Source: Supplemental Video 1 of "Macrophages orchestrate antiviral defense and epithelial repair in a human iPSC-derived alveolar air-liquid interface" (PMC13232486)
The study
The authors make human alveolar type 2 epithelial cells (iAT2s) and macrophages (iMacs) separately from induced pluripotent stem cells. They grow the iAT2s on a Transwell membrane at an air-liquid interface, then add iMacs to the apical surface at about 1 iMac per 10 iAT2s, in iAT2 medium without added macrophage growth factors.

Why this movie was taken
It is part of the basic description of the coculture. It is live confocal imaging in a single panel. Red/orange is the SFTPC-tdTomato reporter (surfactant protein C) in iAT2s. Green is most likely the CellTrace dye put on the iMacs before adding them; the colour key is not given, and the iAT2 reporter line can also carry NKX2-1-GFP. No infection or drug is mentioned for this movie. The printed clock runs from 00:00:00 to 14:00:00, read as hours:minutes:seconds, so 57 frames would be about 15 min apart. Day of coculture and scale are not stated for the movie.

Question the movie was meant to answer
How do the labelled macrophages and the epithelial cells behave over time when kept together at the air-liquid interface?

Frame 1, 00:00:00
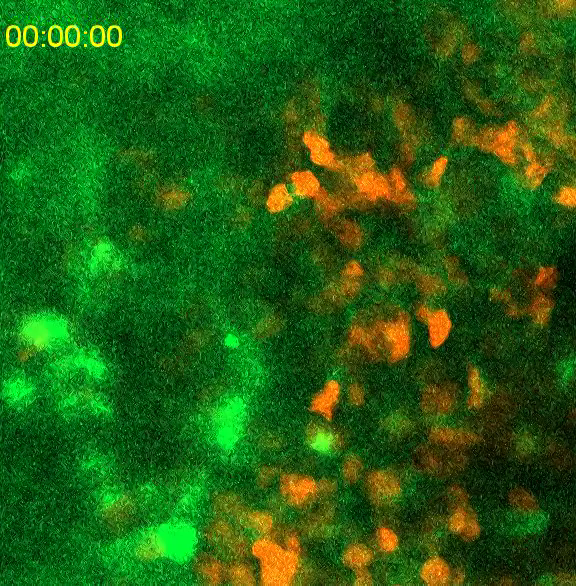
This coculture rebuilds the two resident cell types that maintain the human alveolar surface. Type 2 epithelial cells make surfactant, including surfactant protein C, and in the lung the epithelium is a major source of GM-CSF, which alveolar macrophages need to mature and stay functional (PMC4393158). Alveolar macrophages crawl over the apical surface, clearing debris and spent surfactant. Here iMacs sit on an air-exposed iAT2 layer without added macrophage growth factors, so any support they receive must come largely from the epithelium or from themselves. The movie asks whether they stay, move and contact the iAT2s over hours.

At the start, the iAT2s express SFTPC-tdTomato very unevenly: strongly reporting cells, single or in connected groups, lie among dimmer ones. This probably reflects differing SFTPC promoter activity, though cells out of the focal plane would also look dim. Areas without reporter may hold SFTPC-low iAT2s rather than bare membrane. The compact, brightest cells in the other channel are probably CellTrace-loaded iMacs. They lie on both sides of a reporter-poor area: some against the reporter-rich epithelium, about as many in a cluster on the far side, and at least one among the SFTPC-positive cells. The diffuse signal around them could be NKX2-1-GFP in the epithelium, out-of-focus dye or background, so it cannot identify cells. One frame cannot show migration, uptake or lasting contact.

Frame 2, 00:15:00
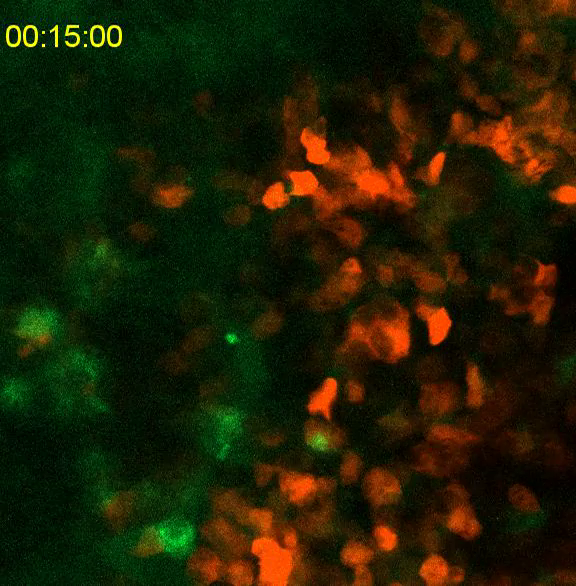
Over these 15 minutes the coculture largely holds its arrangement: iAT2s keep their places in the epithelium apart from slight shared drift, and the presumed iMacs stay beside the same neighbours. The CellTrace-channel signal falls in cells and background together, so this is most likely an exposure or display change, not dye loss or macrophage death.

With less glare, dim SFTPC-tdTomato cells appear between the iMacs, supporting the earlier idea that the reporter-poor area contains SFTPC-low iAT2s. Several iMacs lie against or over such cells. Small tdTomato-positive bodies border one iMac, but whether they are epithelial fragments, debris being taken up or simply overlapping cells is unresolved in this plane.

The iMac near the large SFTPC-bright group now shows a bright rim around a darker interior, perhaps a vacuole or the nucleus, which saturation could have hidden before. Alveolar macrophages can crawl and probe locally, but neither clear migration nor uptake is visible yet.

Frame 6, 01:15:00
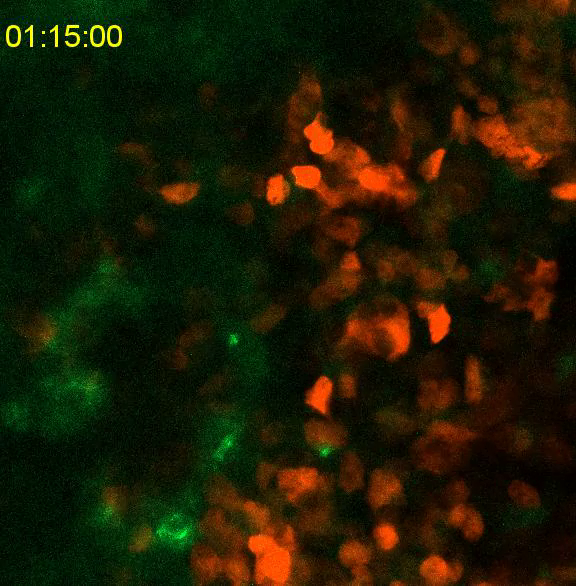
The iMacs now reshape faster than the epithelium rearranges, as expected of macrophages probing a surface while staying roughly in place. The iMac overlying an SFTPC-positive cell contracts, or slips partly out of plane, early in this hour; its dye then stays as a small spot at that cell's edge. Its neighbour nearer the reporter-poor area alternates between broad and narrow profiles, probably through protrusion and retraction with some focal change. The ring-shaped iMac keeps its dark interior, so this is not a one-frame artefact, though nucleus and vacuole remain indistinguishable.

At the far edge of the reporter-poor area, one compact iMac signal fades and diffuse dye extends beside it; spreading, crawling or leaving the plane could each explain this. A faint new patch among SFTPC-positive cells may be another iMac entering focus.

The iAT2s keep their neighbourhoods, but a few bright ones round up or narrow, and two that nearly touched now show a gap. No tdTomato uptake by an iMac is evident.

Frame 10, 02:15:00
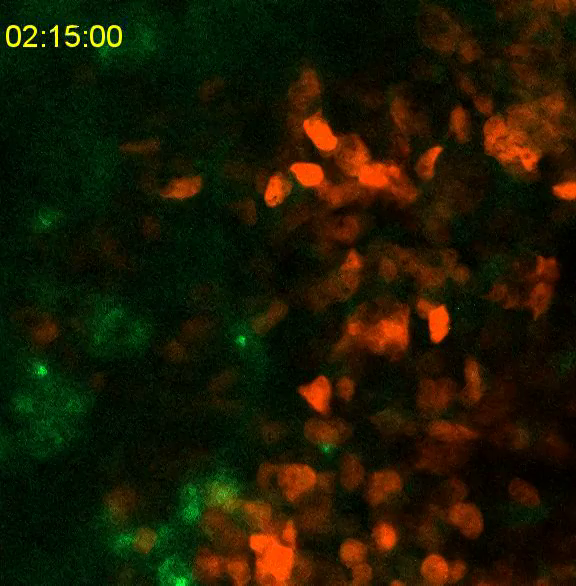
The iMacs now migrate as well as change shape, while the iAT2s keep their neighbourhoods, as expected of crawling phagocytes on a more stationary epithelium. The narrow iMac beside the reporter-poor area first stretches toward the nearby SFTPC-positive group, then its dye becomes rounder and gathers at that group's edge, probably extension followed by retraction of the rear. Dye and tdTomato overlap there, which could mean an iMac lying over an iAT2 or early uptake. The ring-shaped iMac holds its place until late in the hour, then appears to shift along the same epithelial border.

At the far side, diffuse dye separates into patches that shift independently of the iAT2s, and a compact spot brightens beside an SFTPC-positive cell. This favours spread or out-of-focus iMacs over the earlier alternatives of NKX2-1-GFP or background for these patches. Two small dye spots barely move and may be stationary cell parts or debris.

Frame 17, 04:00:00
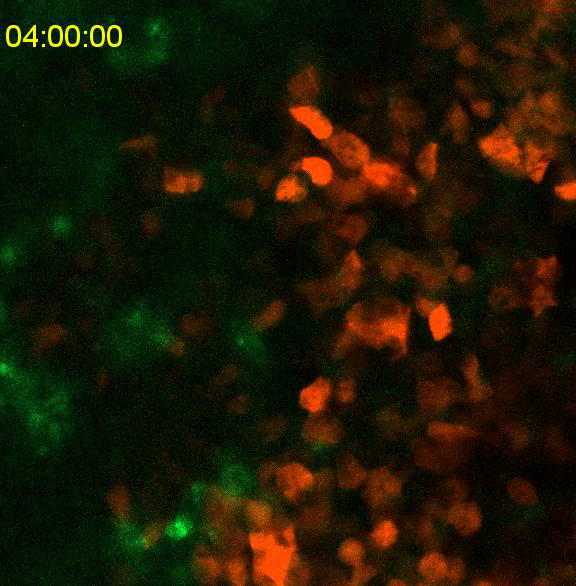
The iMacs keep crawling and changing shape, and the contacts that might have been early uptake now look more like passing overlap. One iMac over the SFTPC-positive cells at the group's edge slides back toward the reporter-poor side and spreads; its dye separates from much of the tdTomato. A second overlaps the same edge at 03:30 and has left it by 03:45, just as a compact, bright iMac appears one to two cell widths away. This is probably the same cell retreating and rounding up, and its outline holds no clear tdTomato; because a faint dye streak already lay there, another iMac entering focus is possible. The ring-shaped iMac had moved to the edge of the field by 02:30 and is gone by 02:45, so it most likely crawled out of view.

Farther out, spread iMacs shift separately: one patch moves away from the epithelial group while another extends to touch a dim SFTPC-positive cell. One of the two stationary dye spots gives way to a broader patch, favouring part of an iMac over debris.

The iAT2s mostly keep their neighbourhoods but are not rigid. One bright cell elongates, its neighbour curves, and a pointed cell rounds up, probably as they adjust to dim or unlabelled neighbours.

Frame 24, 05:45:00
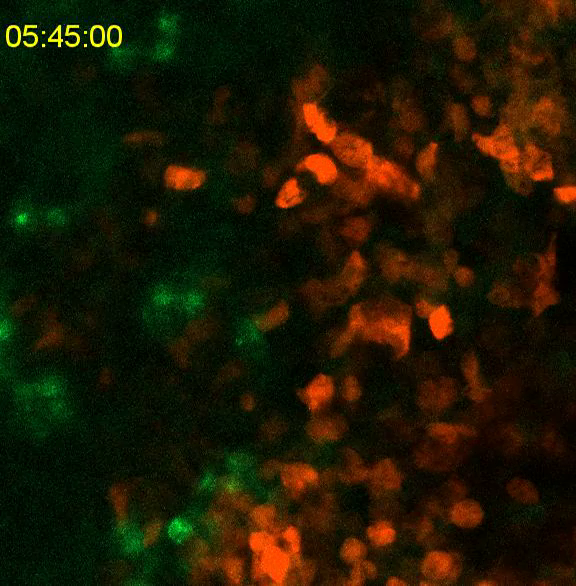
The iMacs keep patrolling at different speeds: some migrate and pass from one epithelial cell to the next while others hold their contacts. The spread iMac patch leaves the dim SFTPC-positive cell it had touched by about 04:30, meets the dim cell beside it for roughly the next hour, and moves on past both toward the central epithelial group; the two dim cells themselves end up close together. The patch's dye resolves into two bright foci, each nearly as wide as a compact iMac, so this is either two neighbouring iMacs or one cell with dye concentrated in internal compartments. No tdTomato visibly travels with it, so these contacts look like brief probing rather than uptake. Farther out, one small dye-labelled body closes on a nearly stationary one, which favours a motile iMac over debris.

By contrast, an iMac stays against an elongated SFTPC-positive cell throughout, and the compact, bright iMac at the large group's border barely moves, perhaps because it adheres firmly there.

The iAT2s keep their neighbourhoods while changing shape. Two bright cells continue to border a rounded dark space, probably an unlabelled cell, and a similar dark space becomes clearer within the large SFTPC-bright group; a lumen or focal change could also explain it.

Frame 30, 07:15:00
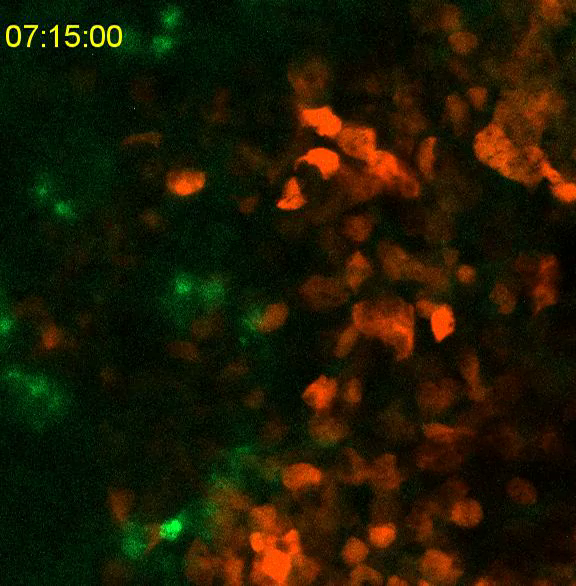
The iMacs keep crawling as the epithelium remodels around them. The two-foci iMac patch advances slowly, about one cell width, toward the iMac holding the once-elongated SFTPC-positive cell. Its foci keep a spacing of about one and a half cell widths, which fits one broad cell with dye in internal compartments or two attached iMacs travelling together. Of the distant pair of small bodies, one keeps travelling and swings beside the other, which itself shifts by up to a cell width, further evidence against debris.

The compact iMac at the large group's border no longer looks firmly anchored: it dims and changes shape, then brightens by 07:00 beside a dim SFTPC-positive cell that narrows. Dye and tdTomato meet along one edge, but the brightest dye holds no clear tdTomato, so the iMac is more likely pressing on or partly covering that cell than engulfing it. The other contact persists while its epithelial partner rounds up.

Elsewhere, away from iMacs, a jagged group of iAT2s becomes smoother and ends up joined to a bright neighbour by a narrow bridge, so epithelial shape change does not require visible iMac contact. Dark specks in these cells could be lamellar bodies excluding tdTomato, or just image noise.

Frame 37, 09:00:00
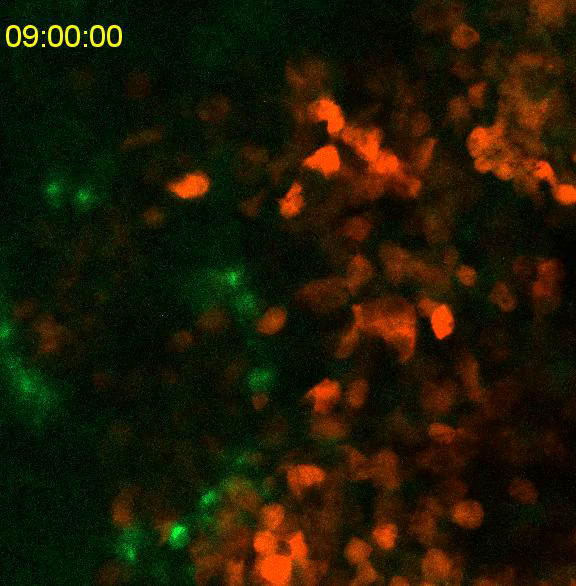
The long iMac-iAT2 contact now ends without the epithelial cell being eaten. From about 07:45 the iMac slides across the once-elongated SFTPC-positive cell, so dye and tdTomato overlap, most strongly at 08:00-08:30; by 08:45 the dye lies past it, and by 09:00 it has moved on toward a small dim SFTPC-positive cell. The crossed iAT2 remains whole and no dimmer than before, so this was probably surface crawling and probing, after a long pause and a quick release. The two-foci iMac patch then advances toward the vacated spot, its foci turning together at unchanged spacing, as one cell or two attached iMacs would.

Along the large group's border, a second compact dye spot emerges by 08:45 from diffuse signal, through rounding or entry into focus. Far from the epithelium, three dye-labelled bodies near the edge of the field, a pair and a dimmer one, all disappear between 08:30 and 08:45; vanishing together favours leaving the plane or field over three deaths.

The two bright iAT2s bordering the rounded dark space lose their curved outline, favouring a deformable unlabelled cell there, though a collapsing lumen remains possible. The smooth iAT2 group becomes lobed, so its smoothing was reversible.

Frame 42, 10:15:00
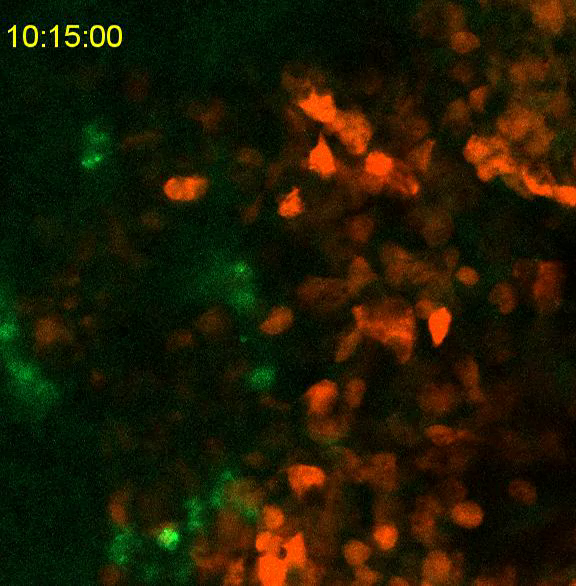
The dye-labelled cells divide into some that shift abruptly and others that hold their contacts. Over the reporter-poor area, a dye-labelled pair creeps less than one cell width until 09:30, then by 09:45 has turned a quarter turn and shifted about two cell widths, goes farther by 10:00, and comes partly back by 10:15. More dye enters at the field's edge at 09:45, and another body appears far from the pair at 10:00 and is gone by 10:15. iMacs crawling fast could do this, but a pair that moves as a unit and returns could also be loosely attached and carried by apical fluid. Movement this fast makes identities uncertain between frames, and again makes leaving the field a better explanation than death for the bodies lost after 08:30. The two-foci patch meanwhile stalls.

At the large group's border, the compact iMac moves onto the dim SFTPC-positive profile beside it, and dye and tdTomato now coincide within one rounded outline. This is the strongest uptake candidate so far, but simple overlap could look identical. Its neighbour spreads into diffuse patches. The small dim cell beside the iMac that crossed an iAT2 flattens and fades, through shape change, focus or uptake.

Among iAT2s away from iMacs, one bright cell rounds up and a gap opens beside it between 10:00 and 10:15, while another grows pointed. Dark specks recur there, making lamellar bodies somewhat likelier than noise.

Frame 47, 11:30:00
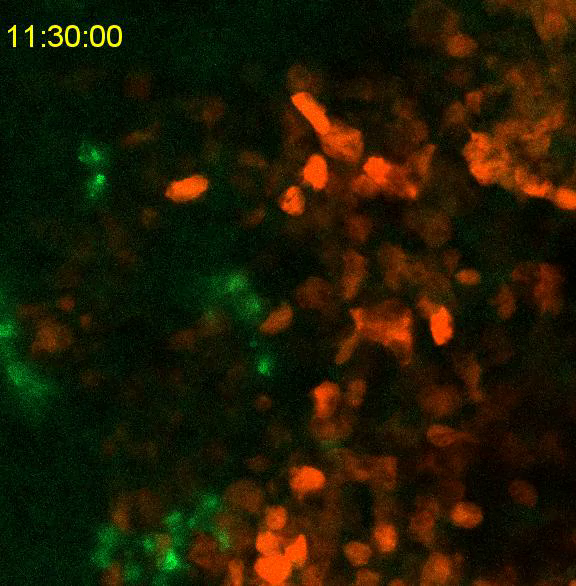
The strongest uptake candidate now looks more like prolonged overlap. Dye and tdTomato coincide best at about 10:30; from 10:45 the tdTomato sits at one end of the outline, and by 11:30 the dye has moved nearly a cell width and lies mostly beside a dim tdTomato profile. That profile shifts only about half a cell width and loses no clear brightness, as if the iMac were sliding off an iAT2 and dragging it slightly, though partial uptake is not excluded. Nearby, dye clears from another dim SFTPC-positive cell, exposing a whole rounded outline as iMac patches spread along this border.

The two-foci iMac patch, stalled until 10:45, then tilts and stretches to the once-elongated iAT2, so this cell is probably being probed again. The compact iMac there contracts and edges toward the patch. Behind it, a small rounded tdTomato body reappears, probably the cell that had faded, weakening uptake there.

Away from iMacs, a jagged bright iAT2 loses its points by about 10:45 and becomes a smooth rod, probably by retracting edges or being squeezed by neighbours, while a pointed neighbour rounds up. The dark space in the large group nearly closes, through cell movement, lumen collapse or focus.

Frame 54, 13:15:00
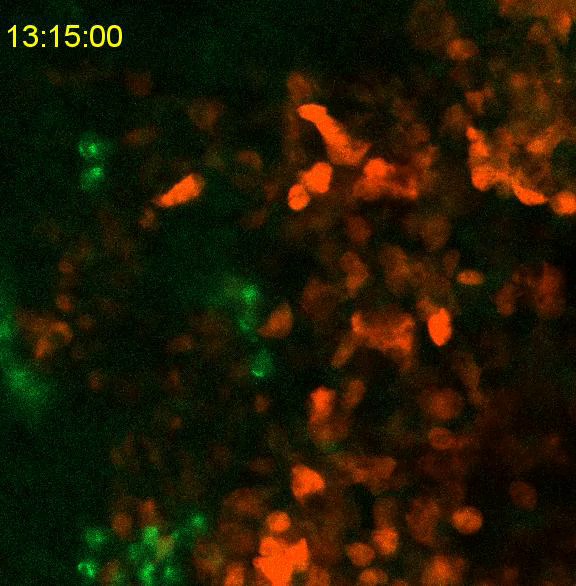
The iMacs settle into local probing near the two-foci patch, while those by the SFTPC-bright group at the lower border stay mobile. At 11:45-12:00 dye from the patch covers the edge of the once-elongated iAT2 and then withdraws by 12:15; this iAT2 becomes flat-sided but stays whole and equally bright, so renewed probing again leaves it intact. The patch pivots to line up with the compact iMac, which broadens from a small spot into a rounded profile with a brighter edge by about 12:30, probably by spreading or coming into focus.

At the lower border, iMac dye gathers by 11:45-12:00, then separates into compact spots, some farther from the bright cells. The spot nearest the bright cells is joined to the rest by a thin dye-labelled process at about 12:15, as an extended or retracting macrophage protrusion would be. The uptake candidate's dim tdTomato profile remains with dye on several sides: crawling around an iAT2 fits, but engulfment is not excluded. The pair that had jumped over the reporter-poor area now barely moves.

Away from clear iMac contact, two bright iAT2s close the gap between them and an isolated one grows a tapered end toward a dim neighbour. A lobed iAT2 group narrows mainly between 12:00 and 12:30, suggesting epithelial contractility or neighbour pressure.

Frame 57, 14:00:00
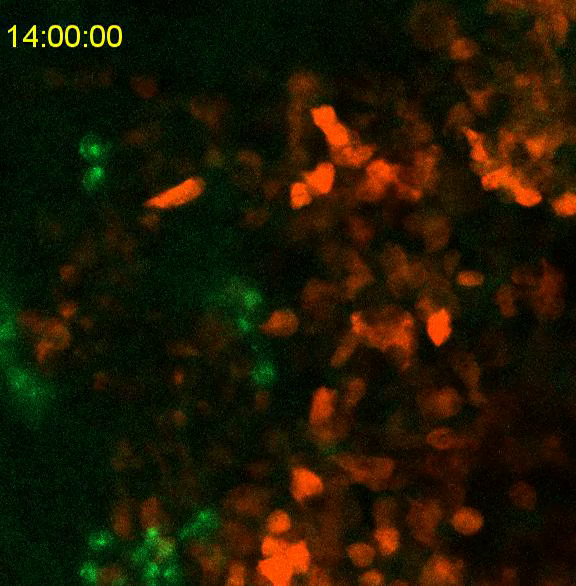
The coculture ends with iMacs still actively probing and the iAT2s still in their neighbourhoods. At the lower border, the iMac nearest the SFTPC-bright group again stretches by 13:30, from a compact spot into a body with a thin extension reaching back toward the other iMacs, then broadens toward the epithelium by 14:00, as a crawling macrophage would. The uptake candidate's tdTomato profile remains beside the dye at undiminished brightness, so engulfment stays unproven. The two-foci patch hardly travels; the once-elongated iAT2 beside it rounds up yet stays whole. Over the reporter-poor area, the paused pair holds its place and spacing as two separate rounded bodies, one now with a bright spot inside a fainter rim, favouring two cells.

Away from iMacs, the isolated iAT2 lengthens and thins, while a long bright one shortens and shows a constriction by 13:45, either one cell retracting its tip or two cells becoming distinct.

Over 14 hours, dye-labelled cells keep moving without added growth factors and no iAT2 is clearly eaten. That fits epithelial support and tolerance, but without an iMac-only control this movie cannot establish either.

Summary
The coculture pairs an epithelium that makes surfactant with macrophages that patrol its surface. SFTPC-tdTomato marks iAT2s, strongly or dimly, probably reflecting SFTPC expression and focus; the CellTrace signal probably marks iMacs. For the first 15 minutes both hold position. Within the first hour or so iMacs extend and retract, and by 02:15 some crawl along the epithelial border; one reaches the field's edge and is gone by 02:45. Between 04:00 and 05:45, one patch passes from a dim iAT2 to its neighbour and then moves on. Another iMac keeps contact with an iAT2 for hours, crosses it from about 07:45 and leaves by 09:00; the iAT2 stays whole and is probed again from about 11:00, with brief overlap at 11:45-12:00. At 10:15-10:30, dye and tdTomato coincide in one outline, the strongest uptake candidate, but from 10:45 they separate and the tdTomato profile stays. Over the reporter-poor area a dye-labelled pair shifts abruptly at 09:45-10:15, by crawling or by being carried, then stays put. Meanwhile iAT2s keep their neighbourhoods but round up, elongate, and open or close gaps. No iAT2 is clearly eaten, and neither cell type shows a clear division. In the lung, the alveolar epithelium is a major source of GM-CSF, which alveolar macrophages need for functional maturation and its maintenance (PMC4393158); such support is plausible here but not measured.

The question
Partly answered. Presumed iMacs remain present and motile for 14 hours, making contacts that last from under an hour to several hours, while iAT2s largely stay put and change shape. The sequence from 07:45 to 09:00 shows crossing without loss of the iAT2; 10:15 to 11:30 shows why overlap is not proof of uptake; 14:00 shows both populations still present, with the iMac by the SFTPC-bright group stretched and spread. Survival of individual iMacs, phagocytosis and epithelial support remain unresolved: there is one plane, frames are 15 minutes apart, some cells leave the field or focus, abrupt shifts may be passive, the colour key is missing, and no iMac-only or iAT2-only control is shown.

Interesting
1. iMacs mostly stay in SFTPC-poor areas and along borders, seldom entering the SFTPC-bright territory: the reporter-rich half of the field holds about 2% of the dye-labelled area at 00:15 and under 1% from 02:15. One dye-positive cell there at 00:00 is a small spot by 02:15 and is not evident by 05:00. Local adhesion, surface height or epithelial signals could guide them, or seeding and focus could explain it. Moderate confidence in the pattern, low in the cause. Test: z-stacks, several fields, tracking against SFTPC level, and randomised seeding.

2. iAT2s reshape reversibly away from visible iMacs: the jagged group smooths by 07:15, becomes lobed by 09:00 and later narrows. This suggests intrinsic contractility or neighbour pressure. Moderate confidence, since focus shifts contribute. Test: iAT2-only cultures, membrane and actin reporters, and myosin inhibition.

3. Dye in the two-foci iMac patch mostly stays in paired spots while it moves and turns. Each focus is nearly as wide as a compact iMac and they lie about one and a half cell widths apart, much like the distant pair, so two attached cells are at least as likely as one cell with internal compartments. Low confidence either way. Test: nuclear, membrane and lysosomal labels in z-stacks; a pH-sensitive cargo would separately test uptake.

